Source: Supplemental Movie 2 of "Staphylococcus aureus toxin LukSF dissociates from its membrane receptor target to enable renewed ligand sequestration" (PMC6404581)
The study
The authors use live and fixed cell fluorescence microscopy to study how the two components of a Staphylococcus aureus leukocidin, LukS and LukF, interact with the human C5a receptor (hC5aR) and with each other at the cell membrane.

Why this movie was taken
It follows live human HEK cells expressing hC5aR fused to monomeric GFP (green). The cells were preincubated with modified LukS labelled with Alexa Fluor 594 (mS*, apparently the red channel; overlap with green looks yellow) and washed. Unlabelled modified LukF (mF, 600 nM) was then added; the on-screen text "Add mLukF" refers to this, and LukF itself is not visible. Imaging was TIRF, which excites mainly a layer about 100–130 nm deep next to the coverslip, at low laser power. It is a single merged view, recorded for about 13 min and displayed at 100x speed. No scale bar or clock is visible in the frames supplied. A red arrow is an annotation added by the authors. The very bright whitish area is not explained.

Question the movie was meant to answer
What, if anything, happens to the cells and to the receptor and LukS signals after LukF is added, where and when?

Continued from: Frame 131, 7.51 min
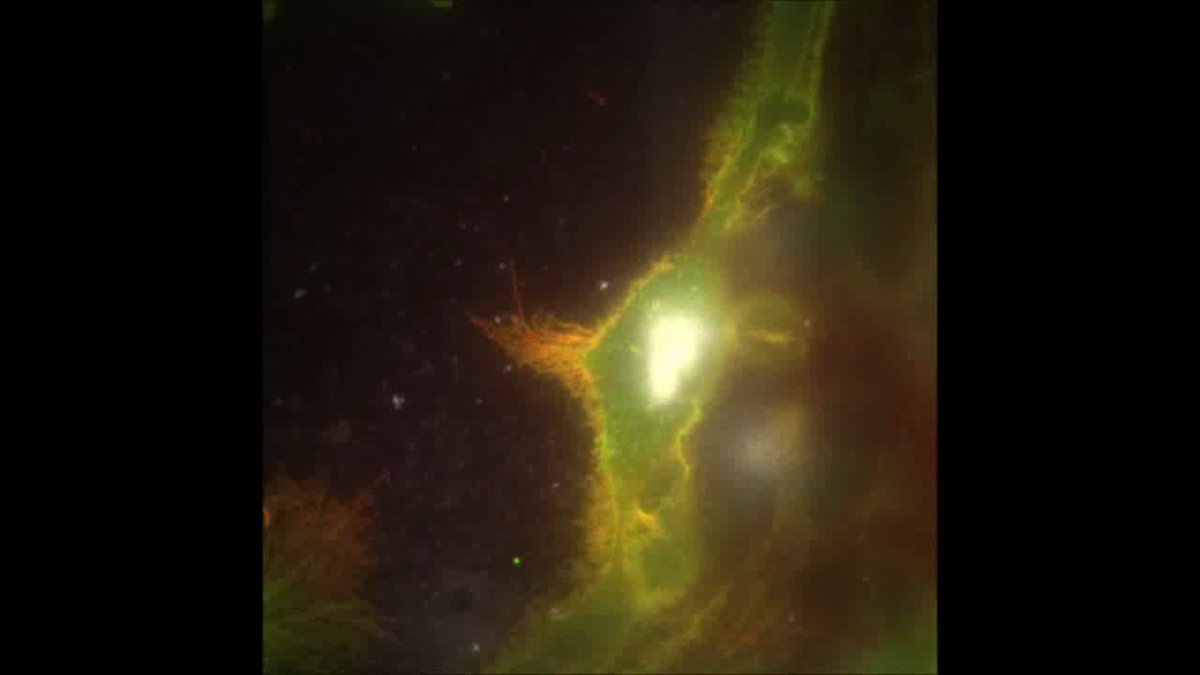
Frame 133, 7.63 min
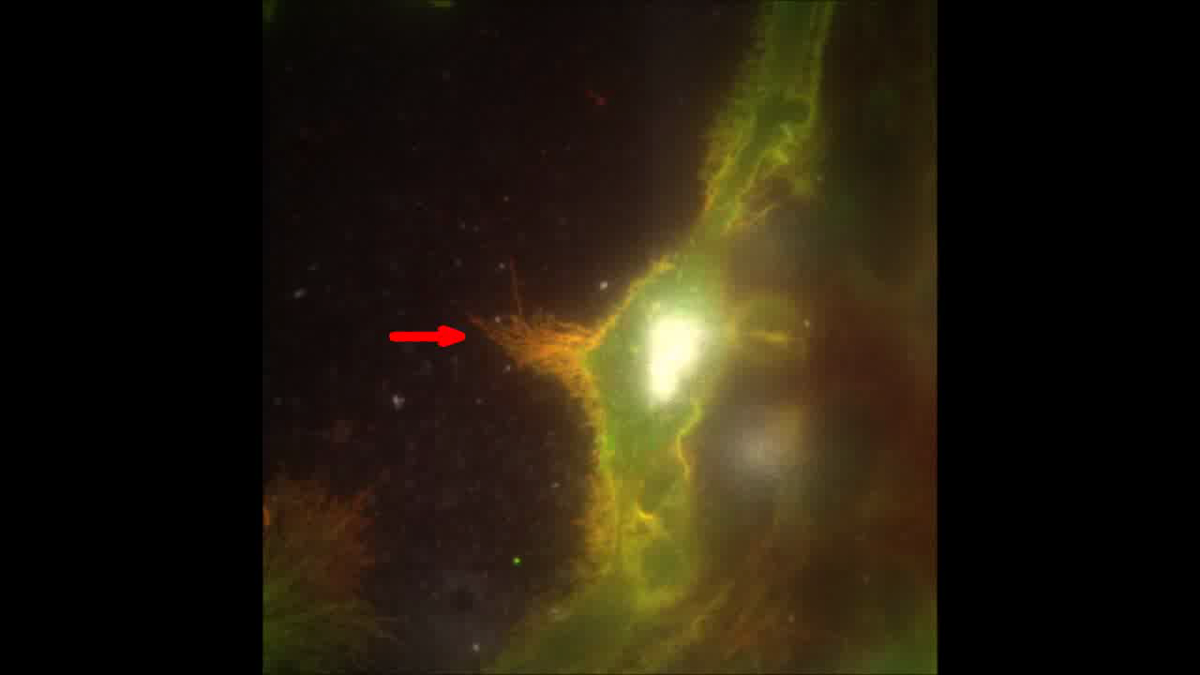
The cell remains spread and anchored over these seven seconds, with no bleb, swelling or rounding. The authors' arrow now picks out the fan-shaped protrusion, the most LukS-rich part of this cell. It suggests they saw a response there, but it is not itself evidence of one. The fan's filopodia or retraction fibres keep their length and attachment, LukS stays on them, and no vesicle or local loss of receptor is visible.

The membrane folds of the upper extension and lower body look a little sharper in the last frame, but the whole picture is redrawn by the video compression at that moment. The signal in the membrane between the folds keeps the same proportion to its surroundings, so there is no sign that membrane has loosened from the glass. If pores are opening, they have not yet altered the cell's contact with its support.

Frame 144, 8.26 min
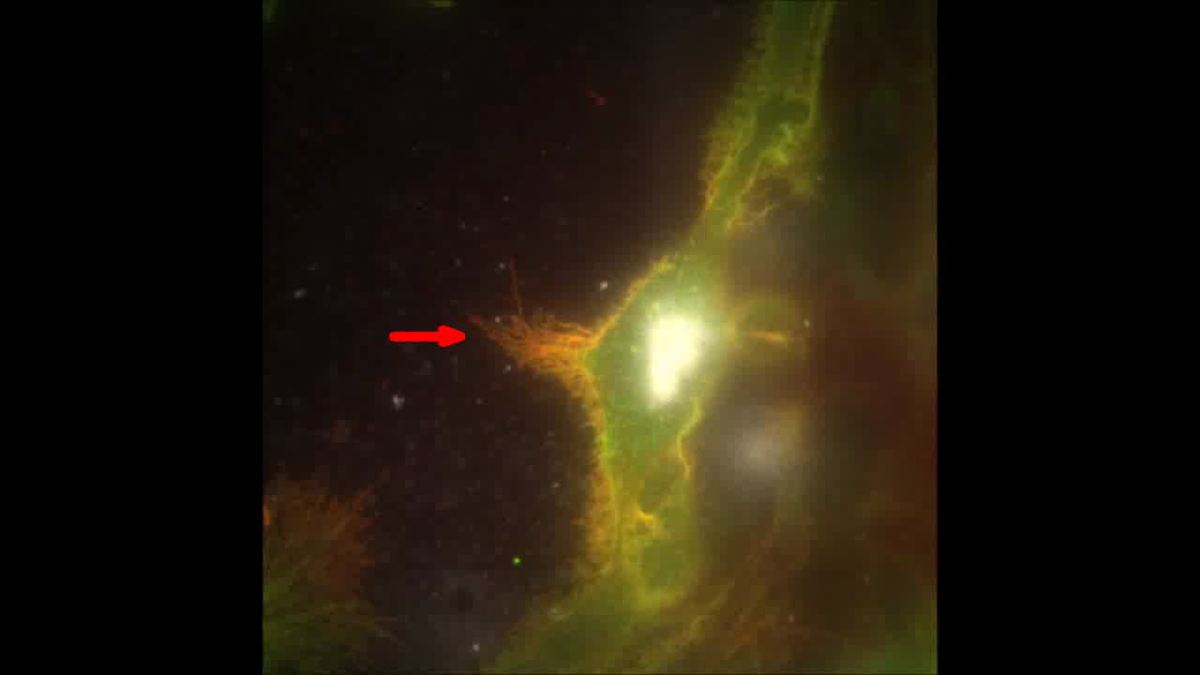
The cell still shows no distinct response, and the marked fan keeps the same arrangement of processes. Its balance moves further toward LukS, by about 3% since 7.5 min, but that continues the smooth drift in place since the start, and the fringe and lower body shift by similar amounts. Nothing therefore singles out the fan as a place where LukS is newly gathering or leaving the receptor. GFP bleaching shared by the whole field remains the simplest explanation, with slow receptor release possible.

In the upper extension, the dark area bounded by the fold has been present from the beginning, and receptor there stays at about 0.7 of the level in the neighbouring strand. It is probably membrane held slightly off the glass all along, and not adhesion being lost now. The cell remains attached, without a bleb or obvious swelling, and the receptor-bearing particle outside the fringe stays put. Any pores are still too few or too well compensated to disturb shape.

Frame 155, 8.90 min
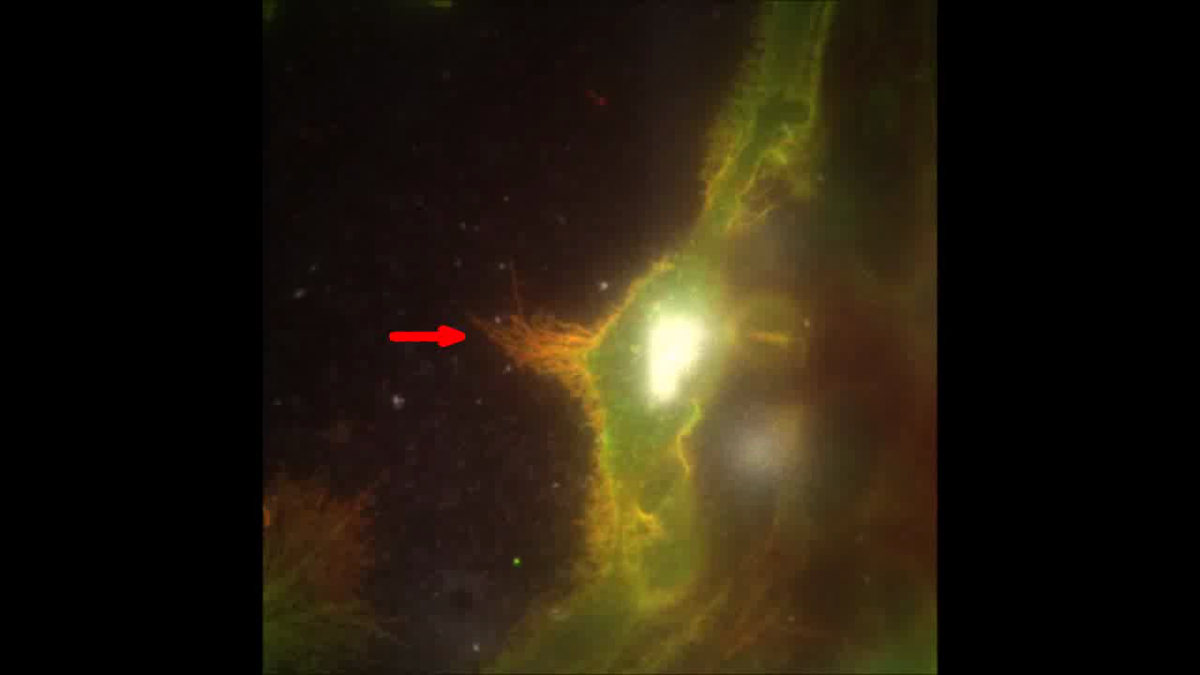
The cell keeps its shape and adhesion through 8.9 min, without a bleb, swelling or rounding. In the marked fan, the processes hold their positions, and the balance drifts only slightly further toward LukS, in step with the fringe and lower body. LukS could already be held there in complexes with LukF, but persistence alone cannot show that.

The clearest change is outside the adherent footprint. A blurred bright patch beside the cell, out of the focal plane and steady until now, begins to brighten after about 8.3 min, gaining about 5% in receptor signal while receptor on the cell keeps fading. It rises in all channels together, like the patch over the cell body, so it does not report receptor or LukS specifically. A cell or debris above the glass may be changing thickness or position, but its source is unknown and it cannot be read as toxin damage.

The dark fold-bounded area of the upper extension, the lower-body folds and the beads below the fan stay as they were. The receptor-bearing particle remains alone, so detachment or shedding is not spreading visibly.

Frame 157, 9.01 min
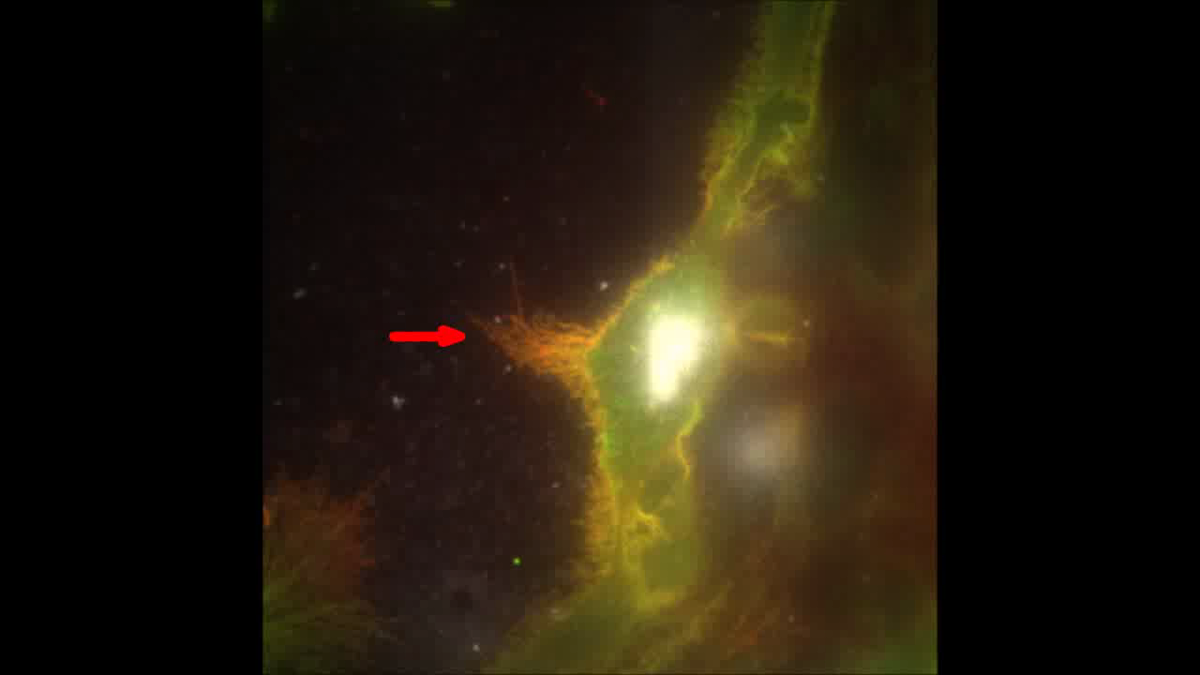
The cell shows no clear new response over these seven seconds. It keeps its grip on the glass and its outline, without a bleb, swelling or rounding. The marked fan remains rich in LukS, its processes neither retract nor shed visible vesicles, and the receptor-bearing particle beside the lower fringe stays alone.

The membrane between the two lower-body folds has been darker than the adjacent body since the start, and its proportion to that body does not change here. The slight sharpening of its border comes with a compression refresh of the whole image, so adhesion is not loosening at a second site. LukS held on the fan remains compatible with complexes containing LukF, but nothing here shows that open pores are overwhelming volume control.

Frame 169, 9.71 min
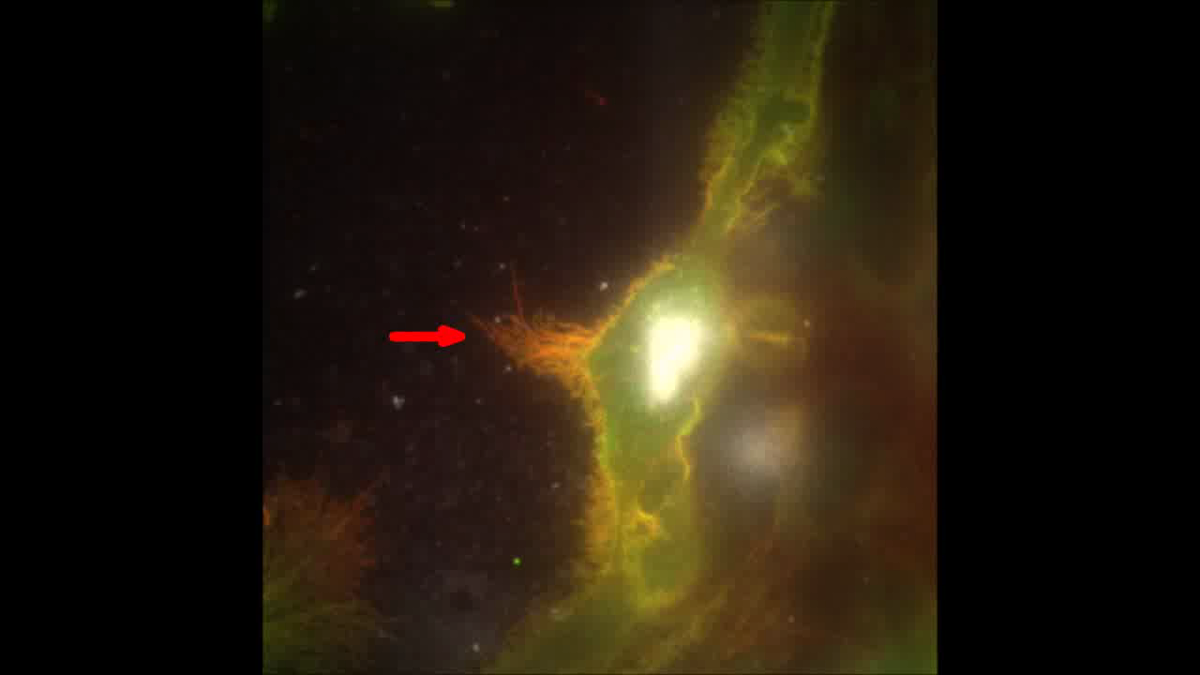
The cell remains attached, with no bleb, swelling or rounding, so nearly ten minutes in it still shows no visible failure of volume control. The darker membrane between the lower-body folds keeps the extent and relative signal it has had throughout, consistent with a lasting gap between this stretch of membrane and the glass. Adhesion is not visibly unzipping from it.

In the marked fan, the strands and the long thin process become slightly richer in LukS relative to receptor, by about 4% since 9.0 min, with the fringe and lower body shifting by about 2%. Part of the fan's change is seen at 9.71 min, when the whole image also sharpens. The fan may be drifting a little faster than the rest, through LukS retention in complexes with LukF or receptor separation, but the difference is small and continued GFP bleaching still explains most of it. The beads below the fan persist while slowly fading, and the receptor-bearing particle remains alone, giving no sign of spreading receptor clustering or shedding.

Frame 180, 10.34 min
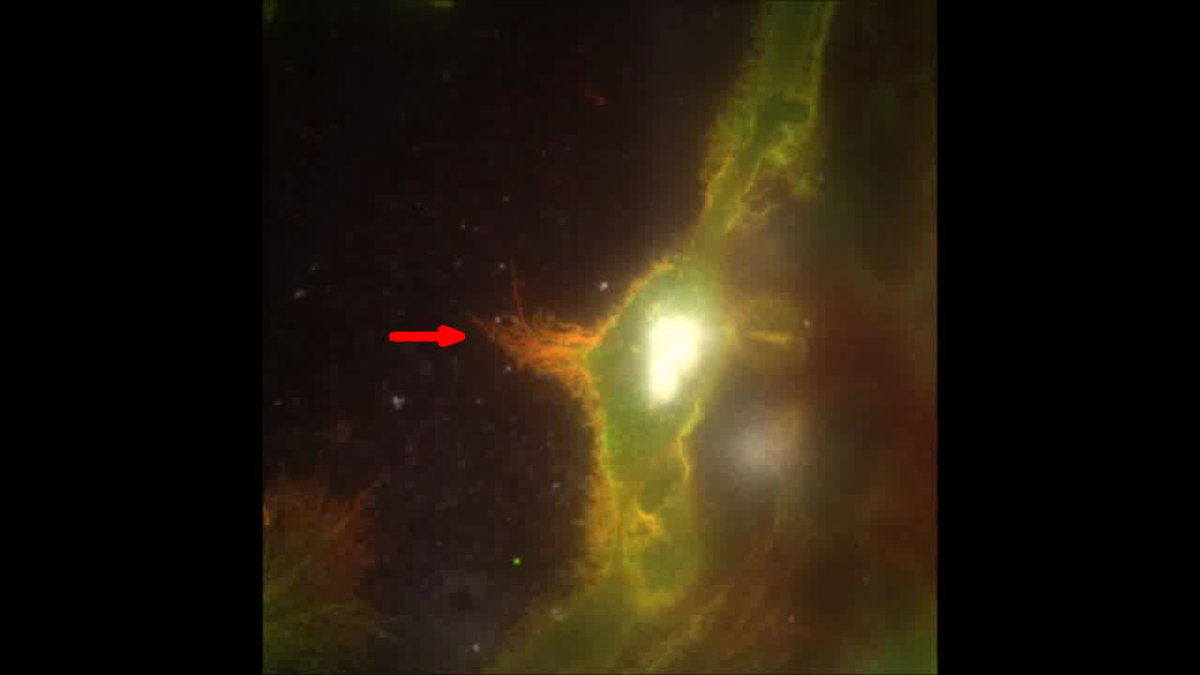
The cell holds its volume and adhesion past ten minutes, with no bleb, swelling or rounding, so toxin still on its surface has not produced visible membrane failure. In the marked fan, the slightly more LukS-rich balance noted at 9.71 min persists and barely grows. LukS is therefore being retained while the receptor signal stays low, but neither a steady release of receptor nor progressive gathering of LukS is evident. The fan's processes bend a little, a movement small enough to be ordinary flexing.

The darker membrane between the lower-body folds keeps its extent, so the gap there is stable and not spreading. The receptor beads below the fan remain visible, fading slowly as receptor does elsewhere, and the receptor-bearing particle is still alone. LukS may be held in complexes with LukF, but open pores, if present, are probably too few or too well compensated to change cell shape visibly.

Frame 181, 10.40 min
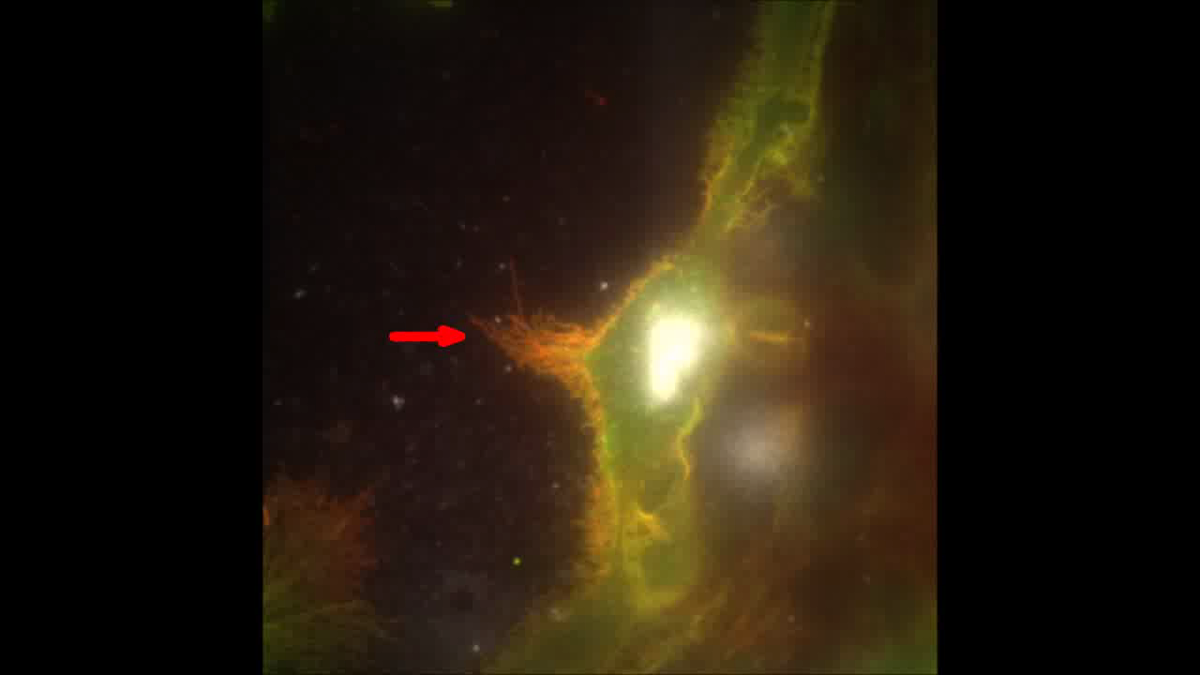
The cell does not visibly respond over these four seconds: it stays spread and anchored, with no bleb, swelling or rounding, and the marked fan keeps its processes at the same length and still rich in LukS. Toxin is therefore still held on the membrane, but nothing here shows whether it is assembled with LukF into open pores.

The fan's strands, the receptor beads below it and the lower-body folds all look slightly softer at once, which points to image compression and not to a change in membrane or receptor. The darker membrane between the lower-body folds survives the softening with the same extent, which supports its being a real, stable patch, probably membrane held slightly off the glass. The receptor-bearing particle remains alone.

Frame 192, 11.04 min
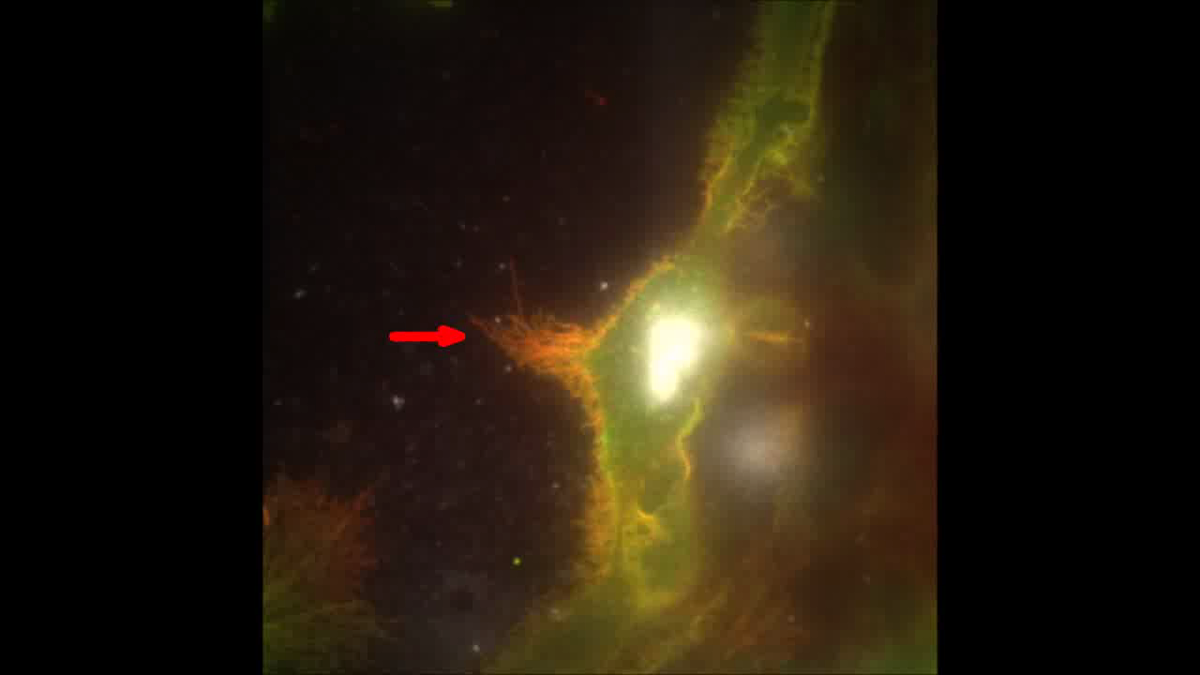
The cell stays anchored and keeps its volume, with no bleb, swelling or rounding, but a second particle carrying receptor signal now flits over the membrane-rich region beyond its lower end. It is seen at 10.75 and 10.80 min, is missing at 10.86 min, reappears at the edge of the field at 10.92 min and is gone by 11.04 min. This jumpy course suggests a free vesicle drifting in the medium and passing in and out of the thin layer lit near the glass. It shows that such particles can reach this cell from elsewhere, which supports the idea that the particle still fixed beside the lower fringe arrived the same way.

The new particle adds almost no LukS signal, only about a seventh of its receptor signal, so it could be membrane with receptor largely free of toxin. The settled particle differs, because it carries LukS as well. Their source is unseen, and cell debris or intracellular vesicles released from a damaged cell elsewhere would look similar.

In the marked fan, LukS stays on the processes, and the balance drifts only slightly further from receptor. The dark patch between the lower-body folds keeps its extent and border. Any pores still have not visibly overwhelmed this cell's volume control.

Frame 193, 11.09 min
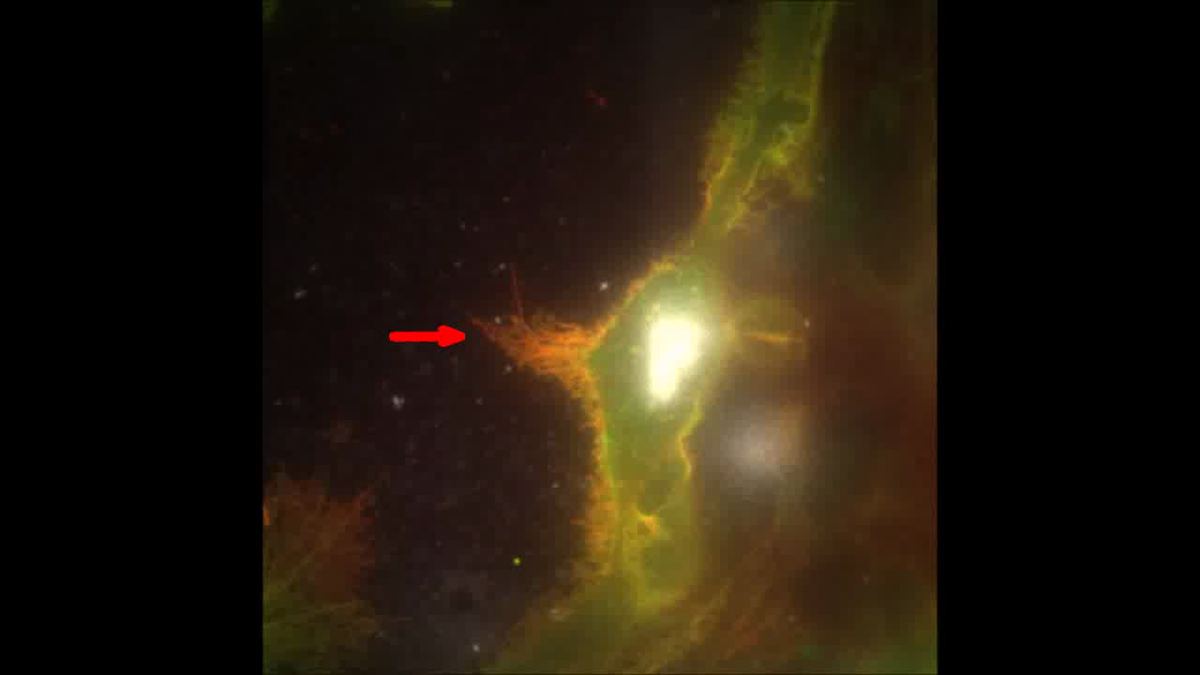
The cell shows no clear response over these three seconds: it stays anchored and keeps its volume, with no bleb, swelling or rounding. The marked fan keeps its LukS-rich processes at the same length, and the balance between LukS and receptor there does not shift appreciably, so toxin is still held on the membrane without visible release or further gathering.

In the lower body, the fine folds below the dark patch lose some detail and the receptor beads below the fan blend into a smoother line. Both soften together, and the neighbouring cell's texture changes as much, so compression explains this better than membrane flattening onto the glass. The dark patch keeps its extent, consistent with membrane held off the glass.

The fixed receptor-bearing particle remains. A faint, blurred receptor spot shows at 11.09 min near where the second particle was drifting, so that particle, or another like it, may still be moving just above the glass. One weak sighting does not establish a continuing stream of vesicles.

